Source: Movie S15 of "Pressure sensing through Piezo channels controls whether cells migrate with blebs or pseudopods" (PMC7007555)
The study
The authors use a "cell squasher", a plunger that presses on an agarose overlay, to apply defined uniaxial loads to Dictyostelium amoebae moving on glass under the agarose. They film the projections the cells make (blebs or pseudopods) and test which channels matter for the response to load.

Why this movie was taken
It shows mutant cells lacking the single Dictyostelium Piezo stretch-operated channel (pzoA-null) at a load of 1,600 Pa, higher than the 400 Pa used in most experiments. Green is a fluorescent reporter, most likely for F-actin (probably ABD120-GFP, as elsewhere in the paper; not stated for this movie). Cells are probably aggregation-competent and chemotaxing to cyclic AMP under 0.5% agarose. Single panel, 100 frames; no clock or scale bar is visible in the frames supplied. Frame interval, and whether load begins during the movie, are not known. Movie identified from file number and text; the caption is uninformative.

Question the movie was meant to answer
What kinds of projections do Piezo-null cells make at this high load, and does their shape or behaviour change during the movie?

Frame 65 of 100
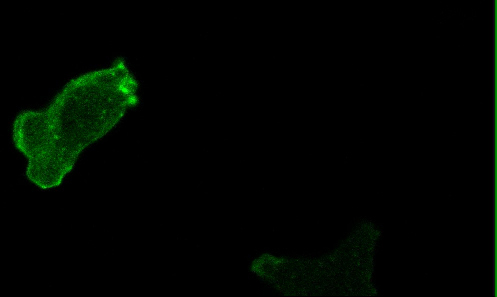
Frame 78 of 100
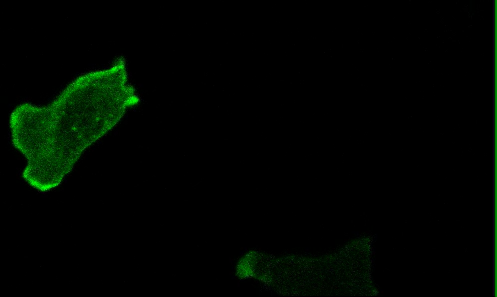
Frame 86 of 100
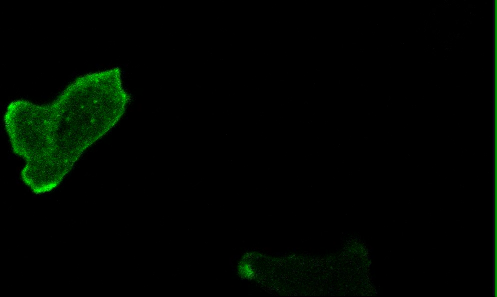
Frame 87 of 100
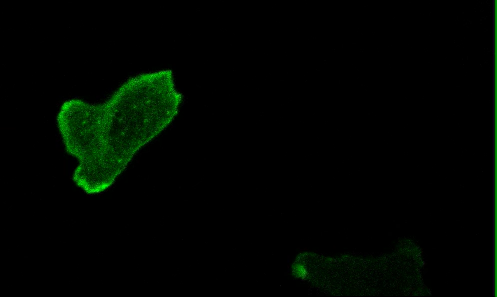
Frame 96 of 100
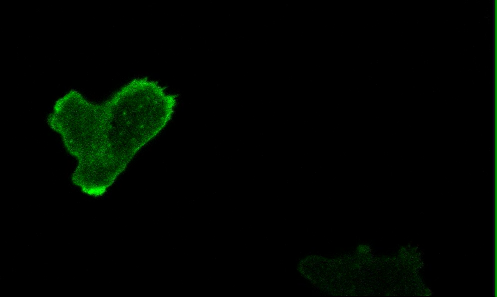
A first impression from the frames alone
Bleb-like steps follow loss of dense actin from the same lobe, twice. Seen: the lobe builds a dense actin corner at frames 57-60, which disperses by 63. The best bleb-like step (edge out, cortex line left behind) comes at frame 65. The lobe again builds a thick actin band at frames 91-94. As it thins at 96-100, several small dim-rimmed bumps appear on that lobe while the lower tip keeps its dense cap and does not bump. Known: blebs need the membrane to detach from the cortex, and a weak cortex helps this. Inference: one projection may alternate between pseudopod and bleb modes, with blebbing allowed locally when the pseudopodial actin network collapses. Piezo-null cells could then bleb under load without the stretch channel. There are only two episodes, so this may be coincidence.

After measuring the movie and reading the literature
Actin fades before some bulges, not most steps
In one squashed amoeba lacking the Piezo channel, 4 of 6 fast outward steps in two chosen episodes followed a local loss of actin, but across the movie only 5 of 31 did, and none of 3 clear bulges in another movie did.

The test that would decide this, whether true blebs follow local actin loss more often than chance, could not be run: there is no membrane marker, and my attempt to sort blebs from pseudopod steps failed. What follows is about fast edge steps in one Piezo-null cell and three hand-picked blebs in another.

The events are real. A dense actin corner on the flank lobe peaks at frames 58-60 and halves by 64; dim steps leaving a bright line behind come at 64-65. A second band peaks at 92-95 and fades by 100 while dim-rimmed bumps appear. Focus, bleaching and the field shift do not explain them.

Within those two episodes the first reader's order holds in part. Four of 6 fast steps followed a local actin drop of about a quarter or more, and 3 of 5 bump sites fell from a recent peak before the bump. The two largest steps did not: the main step at 64 lay below the faded corner where actin was rising, and the step at 99 followed a rise. The first bump of the second episode began while the neighbouring band was still at its plateau. The tip was not a constant control; it dimmed in both episodes, strongly in the first.

Beyond the chosen episodes the link fades. Only 5 of 31 steps followed such a drop, and the average prior change equals chance. On the lobe, steps followed 70% of collapsed sites and 80% of persistently dense sites, 62% overall; at the tip, none of 43 collapsed sites. These counts overlap and mix blebs with pseudopod advances. In S14, 0 of 3 clear blebs followed loss at their own site.

The simplest account is mixed pseudopod and bleb motility on a lobe that steps often. The caption says this cell makes both and Fig. S8e shows about 40% blebs for mutants at 1,600 Pa, so blebbing without Piezo is already published. That part of the interpretation stands; the local permissive role of actin collapse is untested as a cause and is not supported beyond the chosen episodes. Cortical weakening at Dictyostelium bleb sites is already reported, and blebs flanking pseudopods too. What could be new, a pseudopod patch collapsing into a bleb without Piezo, rests on a few selected events. I score it low.

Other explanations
1. Local actin loss permits a bleb at that site, about 20%. For: 4 of 6 episode steps and 3 of 5 bump sites (drops 23-39% from recent peak); every collapse on the lobe between frames 64 and 82 was followed by a step. Against: 2 of 6 steps, including the two largest, follow rises; 0 of 3 in S14; tip 0 of 43 site-frames; no movie-wide excess.
2. Cell-wide dips in front actin favour blebs on neighbouring edge, about 15%. For: tip, lobe and upper flank dim together in 58-67; in S14 nearby dense actin fades before the second bleb (0.51) and somewhat before the first (0.77). Against: nearby actin rises before S14's third (1.73); steps occur throughout S15. Not tested statistically.
3. Focus, bleaching or display, under 5%. Interior steady; rear 135-154 over 58-70; the 86/87 jump is a translation.
4. Site chosen by concave shape, a cause compatible with the main explanation. For: S14 sites 0.60-0.66 inside fraction, S15 bump at 99 0.61. Against: four other S15 sites near flat (0.48-0.56); fast steps overall lie on convex edge (0.034 against 0.021).

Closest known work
Nearest: PMC9037949 (opened in passages). In Dictyostelium under agarose, cortical gaps or weakening are reported at bleb nucleation sites, 39 blebs. Same: local actin loss at the site. Differs: thin cortex and wild-type-type cells, not a dense pseudopod patch in a Piezo-null cell. What would be left as new is only that sequence within a pseudopod patch of a Piezo-null cell under load, and this is not established here.
PMC7007555 (opened in passages): the source; mixed projections and residual mutant blebbing.
PMC5532237 (opened in passages): blebs on either side of pseudopods from concave flanks; scar intact, rupture judged unlikely.
PMC3989058 (opened in passages): review; less polymerisation correlates with more blebbing; rapid switching known.
PMC5800805 (opened in passages): cells without SCAR and WASP do not bleb, so losing pseudopods is not sufficient.
PMC7028084 (abstract only): reduced Arp2/3 triggers T-cell blebbing. Tyson 2014 was not opened (a check failed).

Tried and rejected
Automatic bleb classifier: called nearly all steps bleb-like, including obvious pseudopods; rejected. Its step list depends on threshold, missed the 95-99 bumps, and its printout was cut before S14's lower cell. In S14's upper cell 83 of 85 steps were called bleb-like, at denser edge than average, with 3 drops of 25% or more; these look mainly pseudopodial and do not test blebs. Collapse-then-step test, whole front: 27.5% against 24.9% shifted null, p 0.39. Last-two/early ratios at S15 bump sites 95, 98 and 99 are unusable because the site lay outside the cell early on; I used the fall from the recent peak instead, a choice made after seeing the data.
Correction to my first draft: it stressed the wrong place and order and omitted that 4 of 6 episode steps and 3 of 5 sites did show prior local loss.

